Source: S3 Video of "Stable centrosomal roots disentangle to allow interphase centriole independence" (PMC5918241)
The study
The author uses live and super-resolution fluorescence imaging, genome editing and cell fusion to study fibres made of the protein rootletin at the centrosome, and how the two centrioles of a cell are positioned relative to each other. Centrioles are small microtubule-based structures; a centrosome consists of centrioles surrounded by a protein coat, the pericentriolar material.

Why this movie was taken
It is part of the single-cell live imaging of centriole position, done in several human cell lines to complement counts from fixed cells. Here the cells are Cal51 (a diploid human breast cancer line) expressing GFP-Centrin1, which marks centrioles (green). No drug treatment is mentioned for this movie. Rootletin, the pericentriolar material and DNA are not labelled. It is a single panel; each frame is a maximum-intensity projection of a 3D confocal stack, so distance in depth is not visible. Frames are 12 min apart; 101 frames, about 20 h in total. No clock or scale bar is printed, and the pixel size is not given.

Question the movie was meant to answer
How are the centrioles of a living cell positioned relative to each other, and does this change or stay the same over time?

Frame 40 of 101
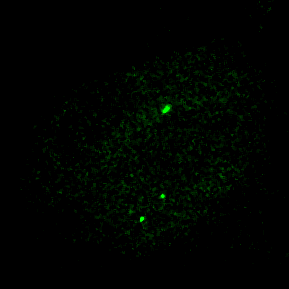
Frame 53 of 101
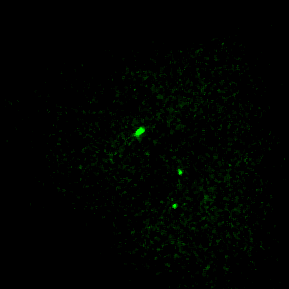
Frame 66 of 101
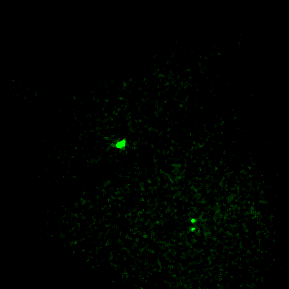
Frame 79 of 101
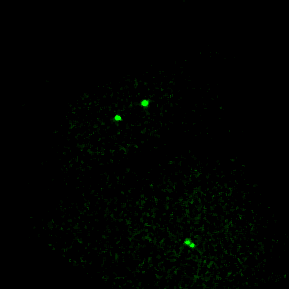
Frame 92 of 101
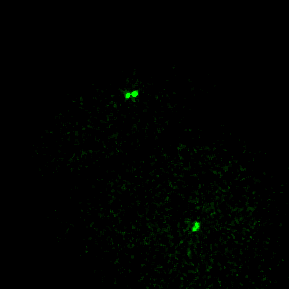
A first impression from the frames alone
Probable sister cells hold opposite centriole-cohesion states for hours, then swap. Frames: from about frame 36 to 73 one pair stays compact while the other is mostly parted. From about frame 75 the compact pair opens repeatedly while the loose pair becomes mostly close. Both states last for hours, longer than a brief fluctuation, and reverse without visible rounding or division. Inference: cohesion may behave like a slow two-state switch set locally in each cell (linker assembled or not, or a changed force balance), rather than following a cell-cycle timer shared by the sisters. The background treats changing position as the question but does not predict opposite states in sisters. This is one sister pair, so chance is possible.

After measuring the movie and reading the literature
Sister cells part their centrioles at different times
In the one dividing cell filmed, one daughter kept its two centrioles apart for hours while its sister kept its pair together, and later the sister's pair parted while the first stayed together; one example cannot show whether this is more than two pairs changing independently.

Limits first: this is one sister pair in one movie, and the tests that would show a switch (many pairs, 3D distances, cell-cycle phase, labelled rootletin) cannot be run here. In the only other movie showing both daughters, S2, opposite states do not appear (0 of 1).

The observation itself holds. A Cal51 cell divides at about frame 26 and each daughter receives two centrioles. From frame 36 to 73, 7.6 h, the upper pair is split in 0 of 38 frames and the lower in 34 of 38, reaching 97 px (about 13.5 µm). From frame 75 to 101 the upper is split in 17 of 27 and the lower in 4 of 27. The states are opposite in 51 of 66 frames (scale estimated from Fig 3B). The upper pair is one large blob and the lower two small spots even when they come close, so swapped identity is unlikely. Two facts soften the story: both pairs are together at frames 91-98, and the upper pair had opened at frames 31-32.

The interpretation is only partly supported. Sisters of equal age differing for hours do not fit a strict shared timer. But the negative correlation comes from one swap, and inside each window the pairs are unrelated. A random walk fits the lower pair and the upper less well (P=0.03 and 0.06), and the two groups of distances are partly a resolution floor. Evidence against my reading: independent pairs with dwell times near those measured reach this much opposition in 3.9% of simulations (1-13% across settings), though for a pattern chosen after the fact.

The lower pair's split looks like one centriole roaming (34 px per frame) beside a quieter partner (13 px), followed by rejoining; identities are clear only at about frames 53-65. One S5 daughter also parts clearly for about 2.4 h and rejoins. Earlier centrin1-EGFP imaging found mobile centrioles in one or both daughters during cytokinesis (PMC2893098).

The source paper reports repeated splitting and rejoining from this movie, but Fig 3B shows the mother cell, and I found no sister comparison or dwell times.

Seen: hour-long, out-of-step splitting in one sister pair. Untested: cause, linker state, centriole age, whether it is common. It is a new case of a known kind. Tracking tens of sister pairs in 3D with a cell-cycle reporter and tagged rootletin would decide whether sisters are independent or loosely timed.

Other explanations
1. Slow two-state cohesion switch held in each cell, beyond ordinary splitting, about 20%. For: log distance fits two groups better than one (4.8 and 32 px; BIC 422 against 464); A makes fewer switches than a fitted random walk (P=0.03). Against: A's longest run is not clearly unusual (P=0.06), B fits the random walk (P about 0.4 for both measures), the low group is partly a resolution floor. Linker state not seen.
2. Inherited difference between sisters (centriole age or depth), about 10%. For: B's blob was smaller from the start (18-27 against 39-52 px, frames 27-29). Against: it does not explain the later swap. Untestable from one division.
3. Active opposition between sisters, about 4%. For: low simulated probability above. Against: no within-window correlation, both together at frames 91-98, S2.
4. Depth, identity or tracking artefact, about 4%.
A strict timer shared by the sisters as the only control does not fit this one pair. A loose timer with delay between sisters is included in the best explanation. Light stress over 20 h may lengthen splits; no unlit control exists, though the mother already split at frames 10-12.

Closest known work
PMC5918241 (source, opened): same movie; repeated transient splitting and rejoining reported. Left over: hour-long, opposite daughter states and the swap are not described.
PMC2893098 (opened, passages), nearest other paper: centrin1-EGFP imaging after cleavage; centrioles separate in 90% of dividing cells, mobility varies between cells, and the mobile behaviour is seen 'in one or both daughter cells'. Differs: cytokinesis and up to 6 h of imaging; no long opposite states or swap.
PMC4441491 (opened, passages): live distance with and without C-Nap1; unlinked centrosomes move back and forth. Differs: RPE1 knockout, no sister comparison found.
PMC9595518 (opened, passages): same author; centrioles dynamically split and rejoin, cNap1 bridges contacts. Differs: no sister dwell times found.
PMC9597181 (review, opened, passages): cohesion pathways; no sister comparison found.
PMC7044459 (abstract only): Cep44 and rootletin in cohesion.
From memory, not checked: Piel and colleagues around 2000, mobile daughter centriole and central mother centriole in G1.
What is left as new: one described example of sisters out of step for hours.

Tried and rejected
Tests the slow-switch claim needs and that cannot be run here: many sister pairs, 3D distances, a cell-cycle reporter, a membrane marker and labelled rootletin. Circular-shift test gave the extreme rank (observed below all shifts), but each series holds only two or three long episodes, so I do not count it as evidence. Spot area as a sign of duplication (A 47 to 53 px, B 29 to 35 px) is unusable because of saturation. Cell outlines show two separate bodies from about frame 66 but overlap at frames 34-52, so early assignment to cells rests on the division and on tracking. Automated spots in S2, S4 and S7 are noisy; these were judged mainly by eye, so the S2 non-repeat is weak.

